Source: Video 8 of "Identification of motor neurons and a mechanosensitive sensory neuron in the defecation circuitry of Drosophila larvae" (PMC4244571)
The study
The authors examine the defecation behaviour of Drosophila larvae and the neurons linked to it, using live imaging of the gut and calcium imaging of neurons in intact larvae. One of these cells is the anus sensory neuron (ASN), a single neuron with its cell body on the anterior side of the anal slit and dendrites surrounding the slit.

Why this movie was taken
It is part of a test of candidate mechanotransduction channels in the ASN. The larva is a nompC null mutant (nompC1/nompC3), lacking the TRPN channel NOMPC, already known from adult hearing and larval gentle touch. NOMPC-Gal4 drives the calcium sensor GCaMP5 (green, brighter when calcium rises) and mCherry (red, not calcium-sensitive); only green is evident in the two frames checked. It is a single-panel confocal time series of a living third-instar larva held lightly under a cover glass, so some movement is possible. Frame interval and scale are not given, and no clock or scale bar is seen.

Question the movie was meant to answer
In a larva without NOMPC, does calcium in the ASN change or stay the same when the anus opens?

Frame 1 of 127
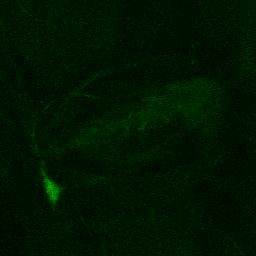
The anus sensory neuron (ASN) sits at the anterior side of the larva's anal slit and is placed to feel the slit move. Its soma is the one strongly GCaMP5-lit cell here, and from it a thin dendrite climbs beside the slit and turns inward as a fine inner branch. A broader, smoother arc along the slit margin crosses this branch but is more likely the rim itself, perhaps a fold of autofluorescent cuticle: in a wild-type larva of the same study a similar loop glows at rest and stays unchanged when the ASN responds. The diffuse band inside the arc is probably the cuticle and tissue of the slit.

When the muscles around the anus open it, the lips should spread and strain the dendrites around them. A mechanically gated channel in that membrane would let in cations and depolarise the cell, and calcium entering, partly through voltage-gated channels, would brighten GCaMP5. NOMPC, a TRPN channel that carries touch signals in other fly neurons, is a candidate for that first step. This larva lacks it, so opening the anus asks whether the ASN can still convert stretch into calcium. The NOMPC promoter still drives the sensor.

For now the slit looks closed, with no clear gap between its lips. The ASN is present and has grown a dendrite without NOMPC. Its glow gives only a starting level, since brightness also depends on sensor amount and focus; a single frame cannot show whether the cell is silent.

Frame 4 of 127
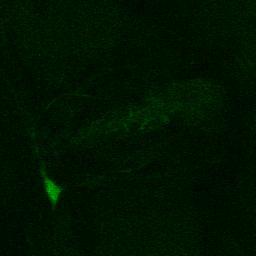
The ASN holds its starting calcium level while the tissue around the slit shifts slightly in depth. The soma keeps its place, shape and roughly its GCaMP5 brightness through these frames, so the neuron shows no calcium response.

The smooth arc along the slit margin fades out, and the ASN's own dendrite is left standing clear: it climbs from the soma, curves beside the slit and continues into the fine inner branch. The arc can vanish while the dendrite stays, so it is probably a separate structure at another depth, most likely the cuticle rim, and its fading is a small shift of the tissue through the optical section rather than a fall in calcium. A slight contraction of body wall or perianal muscles could cause it. The band within the slit also dims a little and a faint thread shows near the opposite lip, but no gap parts the lips.

The anus has therefore not visibly opened, and the steady soma says nothing yet about whether the ASN needs NOMPC. It does give a short baseline, in which minor tissue movement leaves the soma signal nearly unchanged.

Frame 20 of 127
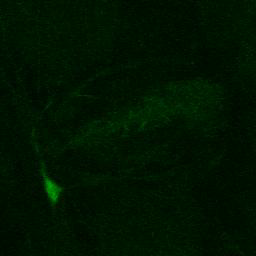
The ASN stays at its resting calcium level while the anus remains closed. Its soma keeps nearly the same GCaMP5 brightness, shape and place throughout, with no spontaneous transient large enough to see, and the band of tissue within the slit stays continuous, with no gap between the lips.

The smooth rim arc along the slit margin comes back into view early and then stays faint, while the ASN's thin dendrite and its inner branch hold their positions. The arc's return without any change in the soma supports the earlier reading that the tissue had briefly shifted through the optical section. The fine marks in the slit also keep their places, so the lips are lying still.

With the lips at rest the dendrites are probably under little extra strain, so a quiet ASN is what one would expect with or without NOMPC. The useful result is a longer, stable soma baseline for judging the response if the anus opens.

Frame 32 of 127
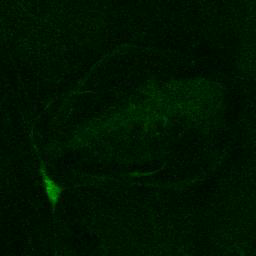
The perianal muscles have probably just begun to pull the anus open. Through most of this interval, up to the frame before last, the slit and the ASN stay at rest; then, in the last frame alone, the smooth rim arc along one margin bows outward, the folds along the opposite margin also lie farther out, and the tissue band between them broadens and becomes more diffuse. The ASN's inner dendrite branch is carried outward with the rim. Displacement away from the slit on both sides fits spreading lips better than the earlier drift in depth, although no clear gap is visible yet.

This should be the first real strain on the dendrites. The ASN soma keeps its resting GCaMP5 brightness, so no calcium rise has reached it. That cannot yet be credited to the loss of NOMPC, because somatic calcium may lag the stretch. A short thin segment near the opposite lip, probably another ASN dendrite, appears brighter, but with the tissue moving it has more likely entered the optical section than gained calcium locally.

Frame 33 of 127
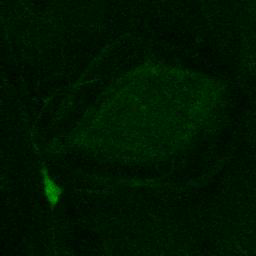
The anus is now opening, and quickly: within one frame interval the narrow band between the lips has become a broad, rounded area with a faintly brighter rim, and the smooth folds on both margins have moved outward. This strengthens the reading that the perianal muscles have begun to pull the lips apart. The weak, even glow inside the rim is probably the hindgut lining or its contents coming into view, perhaps autofluorescent, rather than ASN membrane.

The ASN's inner dendrite branch has travelled outward with the lip by almost half a soma length from rest, so the dendrite should now be under clear strain. Yet the soma keeps its place and roughly its resting GCaMP5 brightness. The bright segment near the opposite lip blurs and dims as it shifts, which supports its having passed through the optical section rather than having gained calcium. The absence of a somatic rise fits impaired transduction without NOMPC, but one frame into this wider opening, a delayed response is still possible.

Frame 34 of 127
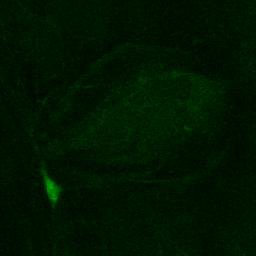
The anus stays open, but its lips have stopped spreading and one side is already easing back. On the margin farther from the soma the smooth rim arc and the ASN's inner dendrite branch both lie closer to the slit than one frame ago, and the edge of the exposed area has drawn in on that side. The opposite margin barely moves, and a thin line on it sharpens, probably a dendrite or fold re-entering the optical section. The perianal muscles have probably passed their fastest pull, although a tilt of the tissue could also produce this lopsided change.

The tissue or contents within the rim have rearranged, and a small bright fleck now lies toward the end away from the soma. It may be gut material on the move, but one frame cannot show that anything was expelled.

The ASN soma still shows no GCaMP5 rise, a second frame without a response while the anus is wide open. This adds to the case for impaired transduction without NOMPC, though a slower response remains possible.

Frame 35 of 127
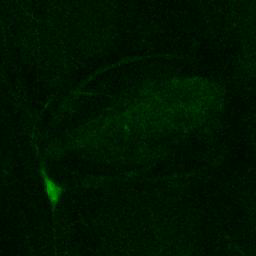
The anus has begun to close: the folds on both margins now lie nearer the slit than one frame ago, the ASN's inner dendrite branch has come back with them, and the glowing area between the lips is narrower. Because both sides draw in together, closure now explains the inward movement noted in the last frame better than a tilt does. The muscles that pull the lips apart are probably relaxing, with elastic cuticle, and perhaps the anal sphincter, bringing the lips back.

The rim arc on the margin farther from the soma turns from a blurred band into a crisp line as it moves in, while the thin line on the opposite margin fades. This fits tissue moving through the optical section better than a calcium change. The fleck at the far end of the slit is gone, and one bright fleck lies near the middle, at the place of a fine mark seen before the opening. It is therefore more likely a feature of the lip returning to its place than gut material on the move.

The ASN soma keeps its GCaMP5 brightness. The main stretch has thus come and begun to ease without a visible somatic calcium rise, as expected if transduction needs NOMPC, though a late response remains possible.

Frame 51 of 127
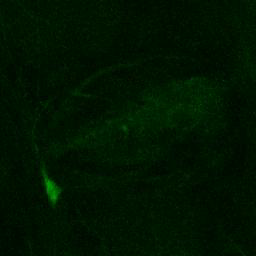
The anus has gone from rapid recoil to slow settling, and then to near rest. The rim arc on the margin farther from the soma and the ASN's inner branch draw in slightly, mostly within the first half-dozen frames, and the glowing tissue between the lips narrows a little toward a slanted band. This slow phase after a quick one fits viscoelastic cuticle and relaxing muscle easing toward rest. The tissue band stays broader than before the opening, so the lips may still be partly parted.

The bright fleck between the lips stays in one place throughout, which supports its being a fixed spot of tissue or cuticle rather than gut material.

The ASN soma shows no GCaMP5 rise over these sixteen frames, only a very slow dimming that also ran through the frames before the opening. A delayed response to the opening is therefore much less likely. The silence fits a need for NOMPC in transduction, but this movie alone cannot rule out weak strain on the dendrites or an unresponsive cell or sensor.

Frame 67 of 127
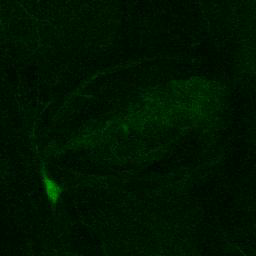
The anus makes one small, brief movement and then holds a steady posture. In the first two frames of this interval the rim arc on the margin farther from the soma shifts outward and turns crisp, while folds and a thin line on the opposite margin come into view slightly farther out; over about five frames both ease back. Outward movement on both sides together looks like a weak pull by the perianal muscles, perhaps an opening that was not completed. The rim travels only about a fifth as far as in the full opening, the ASN's inner branch hardly shifts, and the glowing tissue does not spread. A small change in depth may contribute.

After this twitch the arc, the inner branch and the fixed fleck between the lips keep their places, and the tissue band stays broad. Low residual muscle tone or cuticle that has not fully recoiled could hold the lips slightly parted, but the frames cannot separate these.

The ASN soma shows no GCaMP5 rise during the twitch or after it, only its slow dimming. A late calcium rise to the earlier opening is now very unlikely. The twitch strains the dendrite too little to be a further test of NOMPC.

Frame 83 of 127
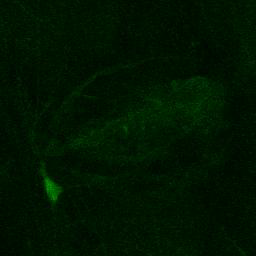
The anus is essentially unchanged, so the lips keep the steady, perhaps slightly parted posture of the last note. The rim arc, the ASN's inner branch and the fixed fleck between the lips hold their places, with no renewed spreading and no further recoil. With both muscle-driven opening and elastic return absent for this long, the tissue has probably reached a mechanical balance rather than pausing partway through closure.

The ASN shows no visible spontaneous calcium transient at rest. Its soma goes on dimming slowly and is now about a sixth below its starting level, and the dendrite nearest the soma fades a little too, while the rim and the glowing slit tissue do not. A loss confined to the labelled cell fits bleaching of GCaMP5, though a slow fall in resting calcium or slight sinking of the cell cannot be told apart from it here. Without new strain, this lengthens the post-opening baseline but adds no further evidence on whether transduction needs NOMPC.

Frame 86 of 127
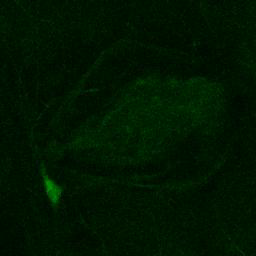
The perianal muscles are probably pulling the anus open a second time, ending the long mechanical balance. The first hint comes one frame early, when folds and thin dendrites on the margin nearer the soma come into view slightly farther out. Then, within a single frame interval, the rim arc on the opposite margin bows sharply outward and the tissue between the lips swells from a slanted band into a broad, rounded area. The rim now bends at an angle instead of curving smoothly, and the ASN's inner dendrite branch swings outward with it, so the pull is probably concentrated at one part of the lip, perhaps near a muscle attachment.

The ASN dendrites should again be under strain, this time after a long rest, which gives the neuron a second test. Its soma keeps its place and the GCaMP5 brightness it had just before, within flicker, so no calcium rise accompanies the start of opening. As in the first opening, this fits lost transduction without NOMPC, but a lagging response needs later frames to exclude.

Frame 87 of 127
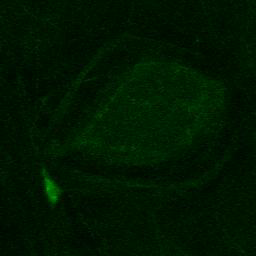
The anus is opening wider, and the second opening now looks much like the first. The diffuse tissue between the lips has resolved within one frame into a rounded area with a crisp, faintly brighter rim and a dimmer, even interior, probably the parted lips framing the hindgut lumen or its contents. The smooth rim arc on the margin farther from the soma runs straighter toward its bend, as a cuticle fold pulled taut would. The ASN's inner branch is carried outward again and now lies almost half a soma length from its resting place, about as far as in the first opening. The opposite margin hardly shifts, so the pull remains lopsided, perhaps because the cover glass or muscle attachments restrain that side.

The ASN dendrites are therefore probably under more strain than one frame ago, yet the soma keeps its size and shows no GCaMP5 rise beyond flicker. This repeats the lack of response at the first opening and fits a need for NOMPC, though a delayed rise is still possible.

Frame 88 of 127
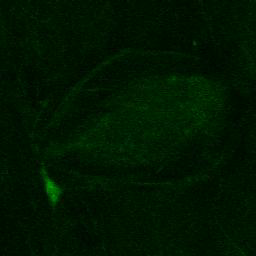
The anus has begun to close again, so the second opening peaked within about two frames, as briefly as the first. The rim arc on the margin farther from the soma drops back toward the slit and loses much of its taut, angled shape, and the ASN's inner branch returns with it, as expected when the pull is released. The crisp edge of the exposed area dissolves and the area starts to narrow. The opposite margin draws in only slightly, so the recoil is as lopsided as the pull was. The perianal muscles have probably relaxed, letting stretched cuticle spring back, perhaps with help from the sphincter.

The soma keeps its GCaMP5 brightness. Two openings have now strained the dendrites without a visible somatic calcium rise during either pull. This repetition fits a need for NOMPC, although a late response to the second opening is not yet excluded, and an unresponsive cell or sensor remains possible.

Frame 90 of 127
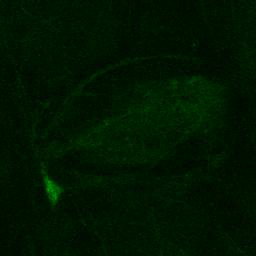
The anus is still closing, but recoil is already giving way to slow settling. The rim arc on the margin farther from the soma and the ASN's inner branch draw in clearly over the first frame interval and hardly at all over the second, while the tissue between the lips narrows toward a slanted band again. This slowing repeats the end of the first opening and fits stretched, viscoelastic cuticle relaxing once the perianal muscles let go. Friction under the cover glass could also slow the return.

The thin line on the opposite margin disappears as the tissue moves, probably by leaving the optical section rather than by losing calcium, since the soma does not dim with it.

The soma keeps its place and its GCaMP5 brightness within flicker. The ASN has thus shown no visible calcium rise through the second pull or the early release, adding to the case that its stretch response needs NOMPC. Only a slower response remains to be excluded for this opening.

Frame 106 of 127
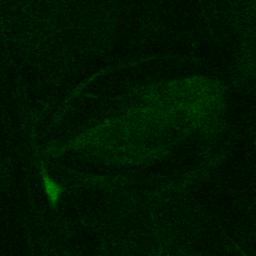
The anus has almost finished settling after its second opening. The rim arc on the margin farther from the soma eases toward the slit only slightly, mostly early in the interval, and ends near the place it held before that pull. The tissue between the lips does not return as far: it stays broader than before this opening. The old fleck in the middle of the slit has not come back, and a different bright spot now marks the lip edge nearer the anterior end, so the lips have settled into a slightly changed position. As after the first opening, the last recoil is small and slow, which fits viscoelastic cuticle losing its remaining strain while the perianal muscles stay quiet.

The soma shows no GCaMP5 rise in these sixteen frames, only its slow dimming, so a delayed response to the second opening is now very unlikely too. Two pulls, each followed by a quiet rest, have produced no visible somatic calcium rise. That repetition makes a missed single response a poor explanation and fits a need for NOMPC in stretch transduction. In a larva of the same study with NOMPC restored, the soma brightens several-fold at each opening, so this kind of neuron and sensor can respond.

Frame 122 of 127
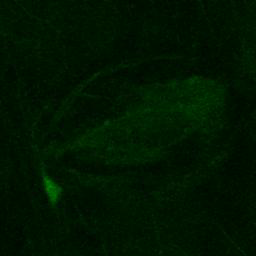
The anus has finished recovering from its second opening and again rests in mechanical balance. The rim arc, the ASN's inner branch and the bright spot on the lip edge keep their places across these sixteen frames, so the small residual easing of the last note has died out. The tissue between the lips remains broader than before either opening, so the perianal muscles are probably quiet but the cuticle has not returned to its first posture. The same sequence of quick pull, quick recoil and slow settling to a standstill followed the first opening.

The ASN soma shows neither a very late response nor a spontaneous transient. Its slow dimming continues, to about a quarter below the starting level, without a step at either opening, and its dendrites fade with it while the rim and slit tissue do not. Bleaching of the sensor is the simplest cause. With no new stretch, this interval does not test NOMPC further; it only extends the quiet baseline after the second pull. A calcium signal confined to thin dendrites could still be too weak to see here.

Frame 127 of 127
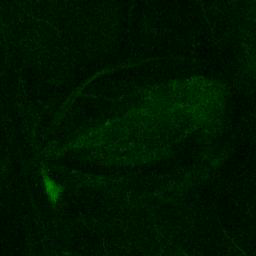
The anus and the ASN stay at rest to the end of the movie. The rim arc, the inner branch and the bright spot on the lip edge keep their places, so no further opening begins, and the soma shows no calcium transient, only the last of its slow dimming. The rim arc looks slightly crisper while the soma does not brighten, as expected if the arc is cuticle rather than part of the cell.

The movie's answer is therefore that somatic calcium shows no rise through two brief full openings and the quiet periods after them. In other larvae of the same study, the ASN soma brightens within a frame or two of each opening in a wild type, several-fold in a NOMPC-rescued mutant, and about twofold in an iav mutant. Beside these, the silence here is unlikely to come from a slow or insensitive sensor, and it fits NOMPC being needed to turn dendrite stretch into a calcium signal, probably as the channel itself or as a part of the cell's stretch-sensing machinery. One mutant larva cannot separate these roles.

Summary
The ASN sits at the anterior end of the larva's anal slit with dendrites beside the lips, where opening should strain them. A working transducer would turn that strain into a current, and the resulting calcium entry would brighten GCaMP5. This ASN lacks NOMPC but still has a soma and a thin dendrite with an inner branch. A smooth arc around the slit is more likely the cuticle rim: it moves with the lips but does not fade with the cell.

The anus stays closed through frame 31. The perianal muscles then probably pull the lips apart from frame 32, widest at 33, as the rim bows outward, the inner branch is carried almost half a soma length, and the tissue between the lips becomes a rounded area. Recoil is clear by frame 35 and settling is nearly done by about frame 41. A small twitch of both margins at frames 52–53 goes no further. A second full opening begins at frames 85–86, is widest at 87 and reverses at 88, and the tissue settles by about frame 106. Fast pull, quick recoil and slow settling fit muscle acting on viscoelastic cuticle. The soma keeps its place and never visibly brightens. Without a frame interval, durations are known only in frames.

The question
In this larva without NOMPC, calcium in the ASN soma shows no rise when the anus opens. Around both openings the soma stays within about 4% of its own slow trend, close to its flicker, and no delayed rise follows. That trend is a steady dimming of more than a quarter over the movie, with no step at either opening. The dendrites fade too, while the rim and slit tissue do not, so bleaching is likely; a slow fall in resting calcium or sinking of the cell is not excluded.

The study's other movies supply the control. In a wild-type larva the soma jumps within a frame (about 1 s) of each opening, in a mutant with NOMPC restored it rises about four- to fivefold, and in an iav mutant about twofold. The silence here is therefore unlikely to be a sensor limit. The answer is clear at the soma but only partial for the whole neuron, since thin dendrites move through the optical section. The movies show that NOMPC is needed, not how it works: in simulations and patch recordings the channel opens when its intracellular ankyrin domain is compressed rather than stretched (PMC8186909), so how lip strain would reach it is open.

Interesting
1. The lips do not regain their starting posture, and the change adds up: the glowing tissue is broader after the first opening and broader again after the second. Lasting muscle tone, or cuticle that recovers slowly, could explain this. Moderately sure, since depth may differ. Test: image volumes with labelled muscle and cuticle, before and after silencing the muscles.

2. The soma hardly moves while its inner branch travels almost half a soma length. It may be anchored, so that strain falls on the dendrites. Sure of the movement, unsure of the anchoring. Test: track points along the dendrite in three dimensions and sever candidate attachments.

3. The anus opens fully twice, briefly and similarly, with no clear expulsion and no somatic calcium rise in the ASN. The motor programme may therefore start and end an opening without this signal. Repeated openings are not peculiar to the mutant, since the wild-type larva responds to six within about 216 s; pressure from the cover glass could trigger them. Sure of the two openings, unsure of the cause. Test: compare the number and length of openings in freely moving mutant, wild-type, rescued and ASN-silenced larvae.

